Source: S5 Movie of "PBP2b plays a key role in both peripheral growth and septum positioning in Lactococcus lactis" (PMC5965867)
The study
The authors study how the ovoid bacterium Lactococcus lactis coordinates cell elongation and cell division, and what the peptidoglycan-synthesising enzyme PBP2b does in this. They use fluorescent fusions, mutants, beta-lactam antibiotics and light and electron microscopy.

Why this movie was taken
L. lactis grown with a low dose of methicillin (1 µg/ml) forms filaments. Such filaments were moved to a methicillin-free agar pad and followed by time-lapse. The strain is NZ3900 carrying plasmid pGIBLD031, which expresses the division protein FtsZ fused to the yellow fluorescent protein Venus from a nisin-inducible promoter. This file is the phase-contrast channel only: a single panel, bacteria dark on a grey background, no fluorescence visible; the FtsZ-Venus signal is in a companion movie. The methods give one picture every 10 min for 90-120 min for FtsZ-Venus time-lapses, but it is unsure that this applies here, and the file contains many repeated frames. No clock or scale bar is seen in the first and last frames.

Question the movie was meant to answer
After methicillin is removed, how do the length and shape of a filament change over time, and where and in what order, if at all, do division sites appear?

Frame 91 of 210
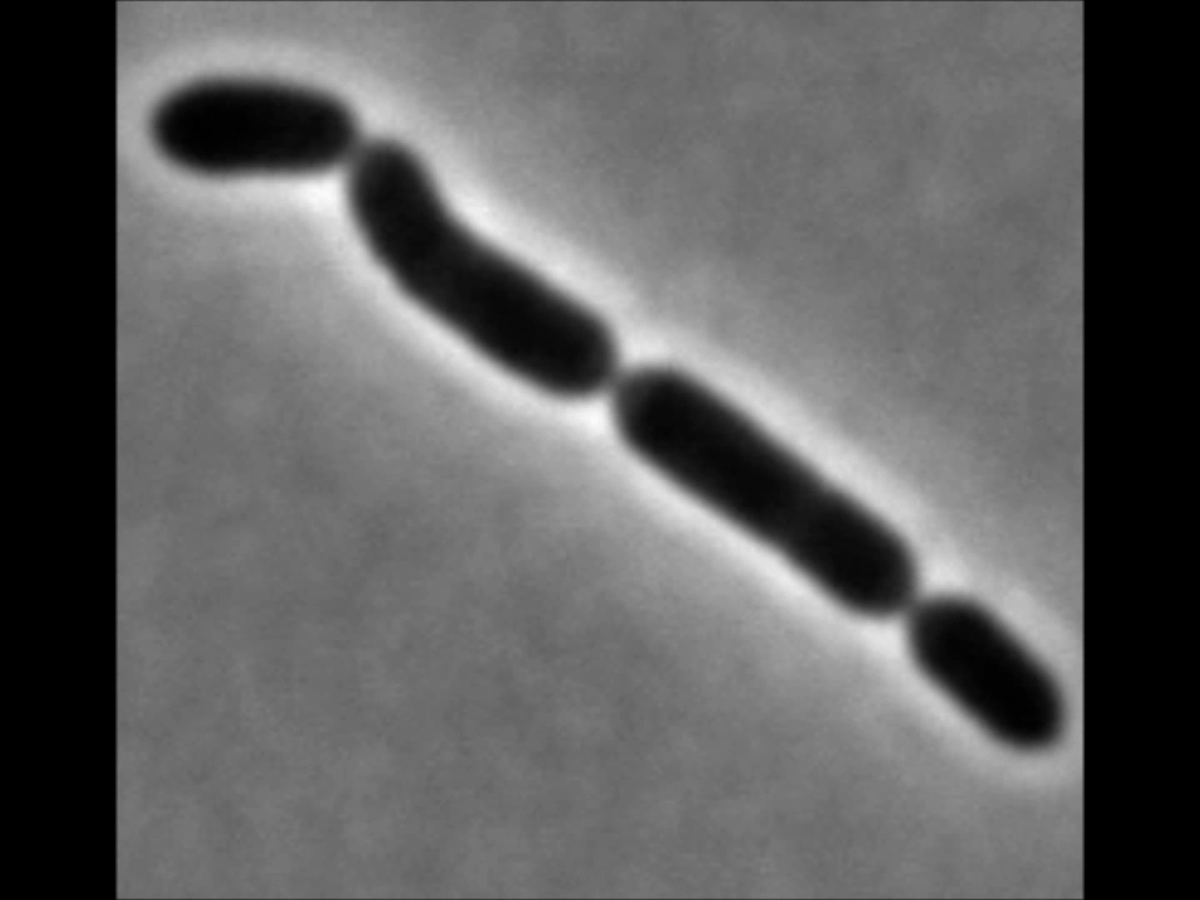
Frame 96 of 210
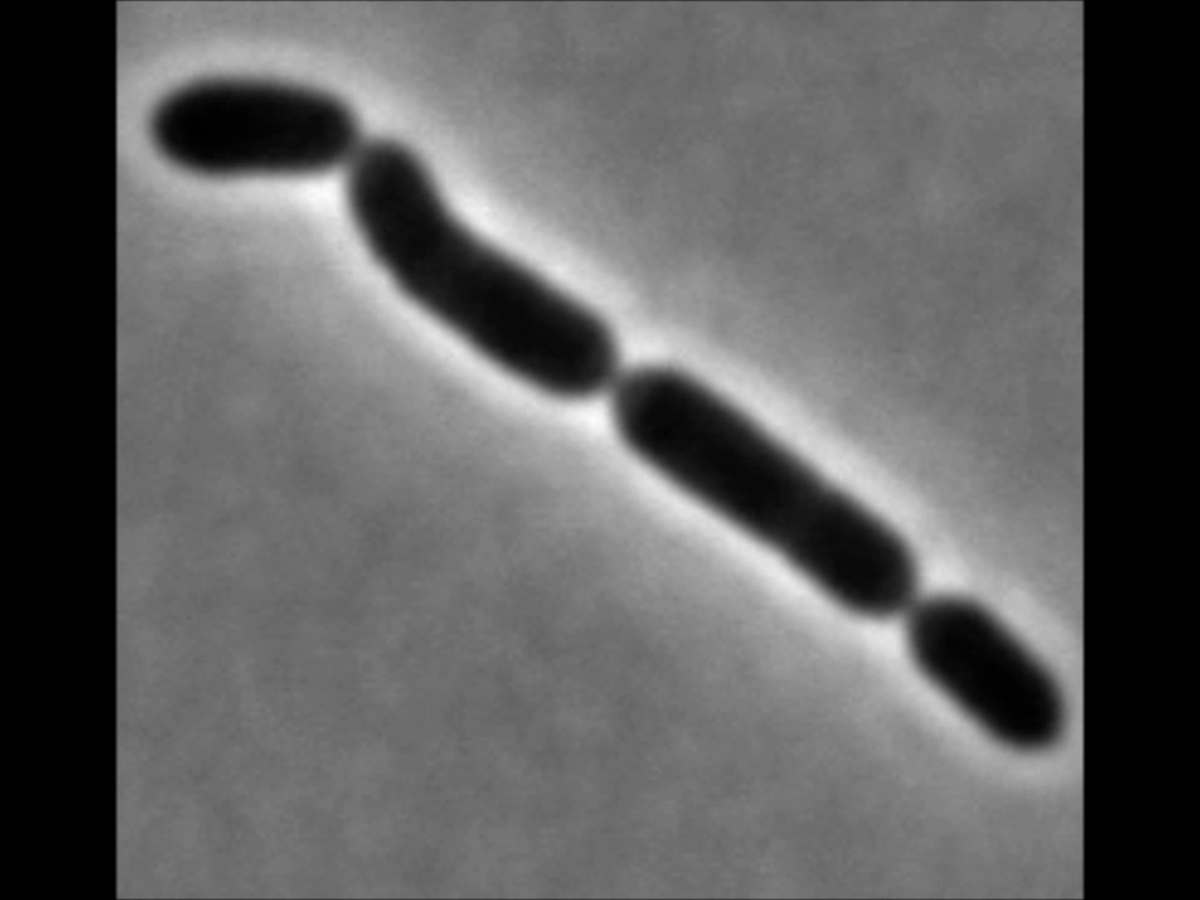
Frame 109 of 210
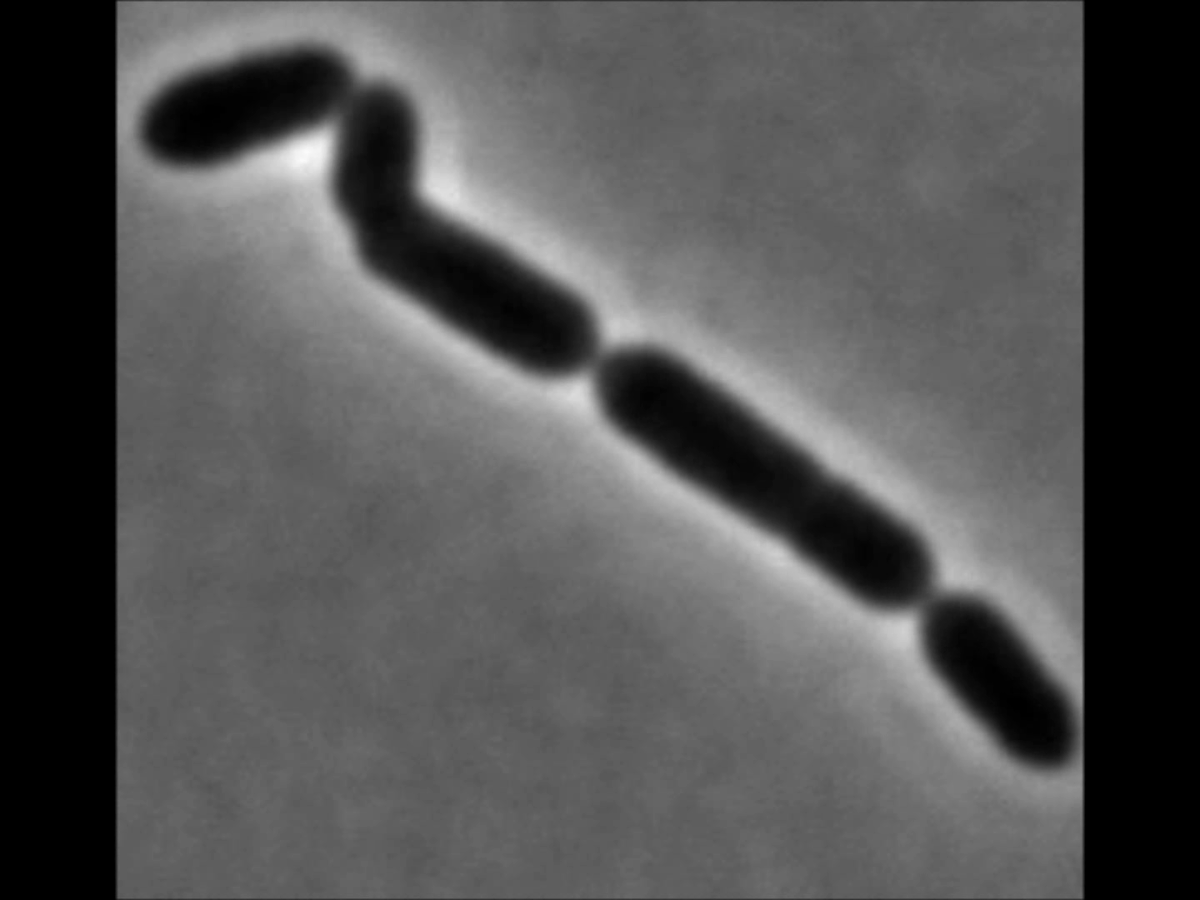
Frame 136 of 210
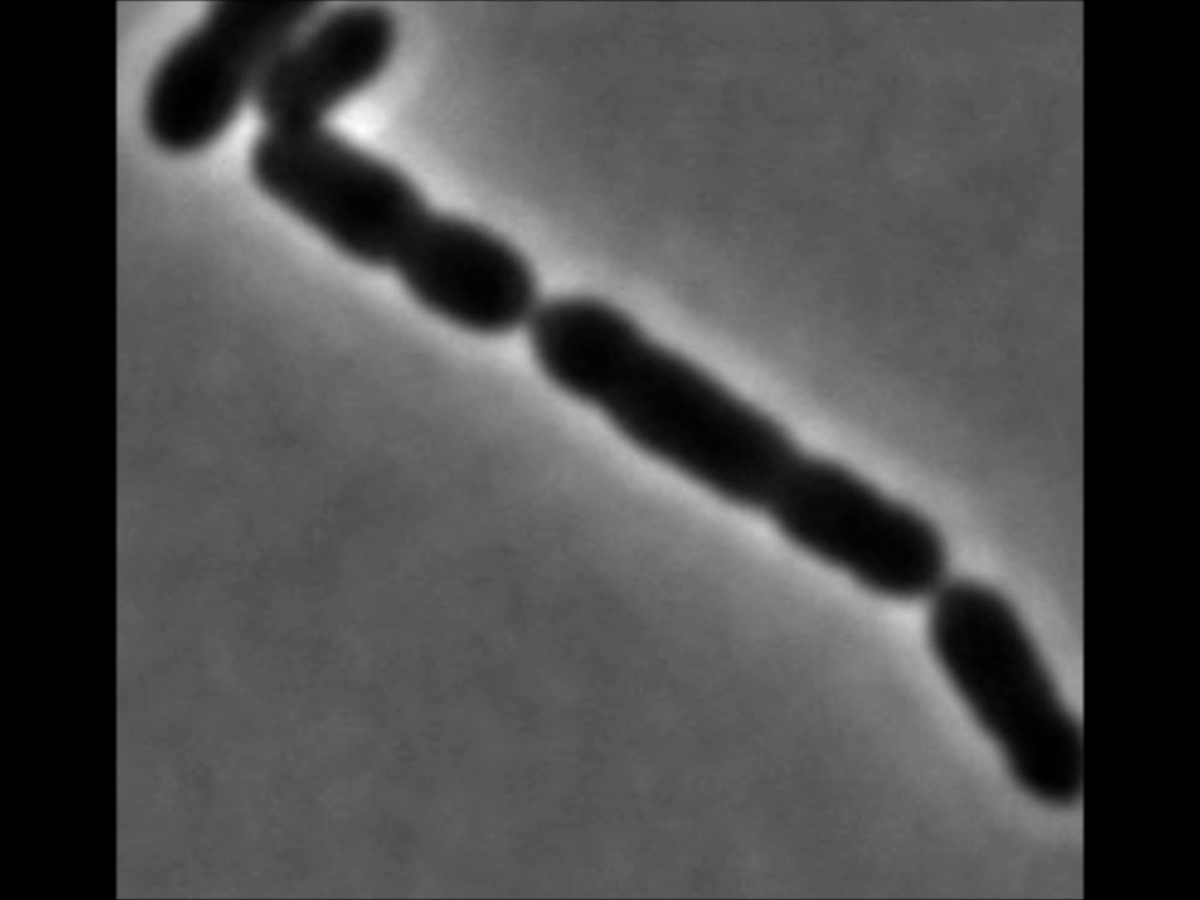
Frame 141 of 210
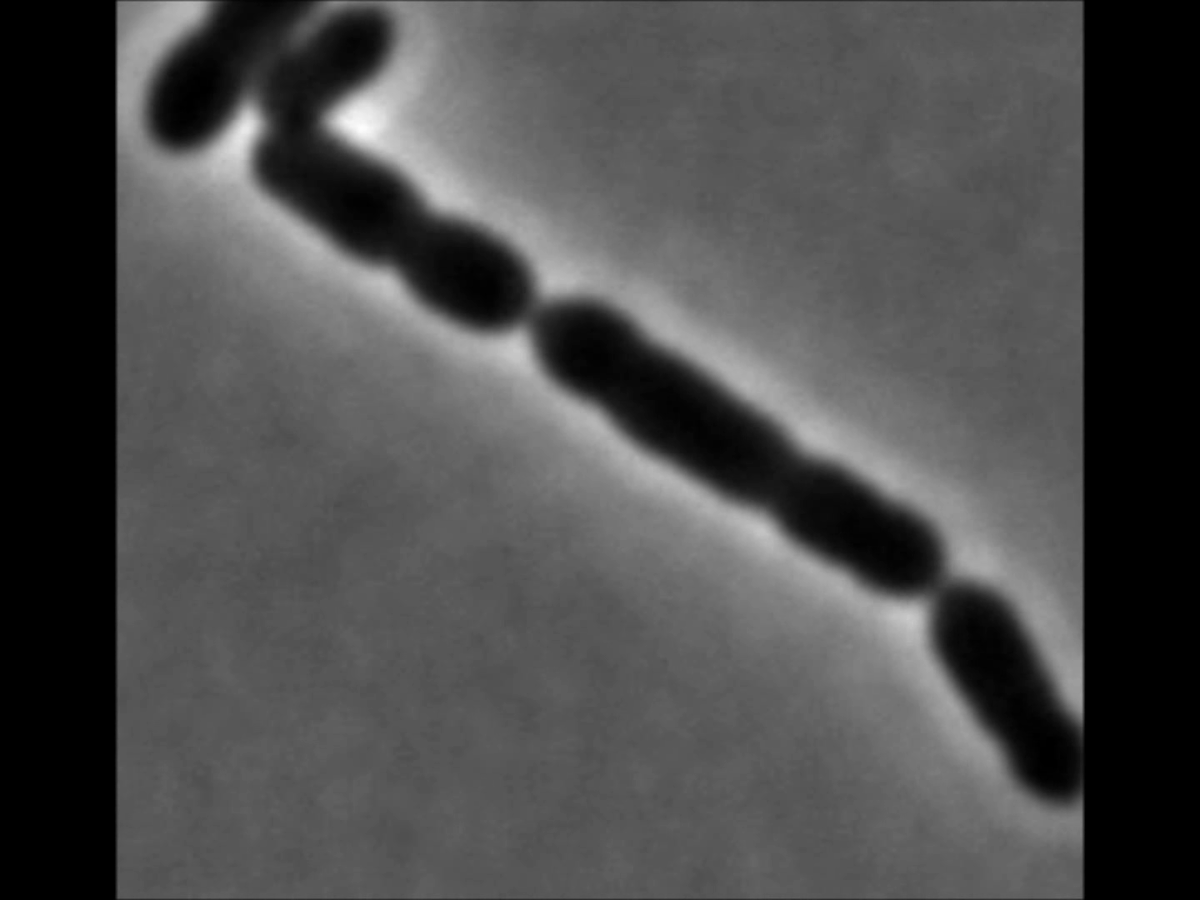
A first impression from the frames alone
The polar cell's odd near-pole site and its neighbour's off-centre waist lie at about the same distance from their shared old neck. Frames: the straighter inner cell's first waist is off-centre (91-151), and the visible polar cell later constricts near its free pole (121-166). Judged by eye at 136 and 151, each site lies about two cell widths from the neck the two cells shared, so they are roughly mirror images about that neck although they opened two to three exposures apart. The notes report mirror symmetry only about the original midcell. Established: in streptococci, new division-site markers arise beside the parental ring and move apart as wall is added between them. Inference: sites may be laid down as sister pairs around each older ring. That would explain why the polar cell divides near its old pole and not at its middle. A common preferred spacing between rings would look the same.

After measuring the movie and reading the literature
Outer division rings often have mirror-image sisters
When a drug-made Lactococcus filament resumes dividing, the next two cuts lie about equally far from the older cut between them, as the authors already describe for its division rings; this held at 3 of the 5 older rings that could be measured.

What could not be tested comes first. These files hold no wall label, no mapZ mutant and only two measurable FtsZ filaments, so the cause is open. The birth of the new rings at the old one is also unseen: they are already 0.6-0.8 cell width away when first resolved.

The observation itself is right for its one pair of sites. After methicillin removal the filament splits into two inner and two polar cells. The next cuts in the right inner cell and the visible polar cell lie 189 and 169 px from their shared neck at frame 136, measured in phase contrast alone. That is a 12% difference, and the two waists appear two to three exposures apart. Frame 151 cannot be judged, because the cells have hinged there.

The companion FtsZ-Venus movie shows why they match. At exposures 3 and 4 the outer right ring is the middle of a triplet, with sisters at 80/78 and 91/90 px. They move outward at 13.7 and 11.9 px per exposure and later coincide with the waists. Later fluorescence ratios depend on the channel offset: 1.14 at exposure 10 with 40 px, 1.23 with 33 px.

Equal sisters occur at 3 of 5 rings measured: both outer rings here and the newest ring of the second filament. They do not occur at the central neck (ratio 1.15-1.38) or at the second filament's first neck, whichever band is taken as sister. A single spacing between all rings is excluded by gaps of 68-81 px beside outer rings and 165-170 px elsewhere.

Does pairing explain the off-centre polar cut? In four polar cells, distance to the sister predicts the site clearly better than mid-cell in 2, is undecided in 1 and is not better in 1. The visible polar band lies at 0.62-0.67 of the cell at exposures 3-6; the other three lie at 0.33-0.46, 0.49-0.56 and 0.55-0.66. So the reader's explanation fits this polar cell but is no general rule. My earlier idea of a nearly inert free-pole half fits the main filament only.

The paper already states that two secondary rings arise 'symmetrically positioned on either side of the constricting ring', and repeat. It shows and plots this on the same filament (Fig 5, S8 Fig) and models it (Fig 9). Paired rings moving out from the septum are established in pneumococcus. What is left is descriptive: later distances, one off-centre cut, and two rings with unequal neighbours.

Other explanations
1) One fixed spacing between all rings (about 5%): gaps at exposure 3 in the main filament are about 68, 71, 170, 165, 81, 80 px. A spacing rule special to young rings is not excluded.
2) Each site set at the middle of its own cell (about 5% for this pair): against it, the visible polar cell's band lies at 0.62-0.67 of the cell from the neck at exposures 3-6 and S7's top polar band at 0.33-0.46. For it, main left lies at 0.49-0.56 and S7 bottom moves from 0.65 to 0.55, so mid-cell remains a fair description of 2 of 4 polar cells.
3) Coincidence (about 3%): equality at 3 of 5 rings over several exposures argues against it, but the exposures of one ring are not independent.
4) Artefact (about 2%): repeats were separated and FtsZ-only triplets need no offset; a wrong offset would alter the later FtsZ ratios (to about 1.2), not the phase-only 189/169 px.

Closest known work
Nearest: PMC5965867 (the source, opened): same filament and the same symmetric secondary rings. Left over: distances through 10 exposures, one off-centre polar cut, unequal flanking sites at 2 rings; all descriptive.
PMC6386697 (passages opened): nascent FtsZ/FtsA/EzrA rings move out from septal rings with MapZ in S. pneumoniae; same pattern, other species, no filaments.
PMC4931243 (passages opened): the MapZ ring splits and midcell wall synthesis carries the two rings to the future sites; MapZ conserved in lactococci; normal pneumococci, no off-centre site.
PMC12203958 (review; seen in search, not opened).

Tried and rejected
A universal mirror rule (3 of 5 rings). One fixed spacing. 'Polar cells divide off-centre' as a general claim (2 of 4). My earlier idea that the free-pole side does not grow: over exposures 3-6 it gains 9 px in each main polar cell (49 to 58, 74 to 83) but 17 and 31 px in the two S7 polar cells, so it is dropped as a general explanation. Venus-PBP2b movies: too misshapen. Five literature searches plus one on MapZ gave no paper on unequal division in reverting ovococcal filaments.

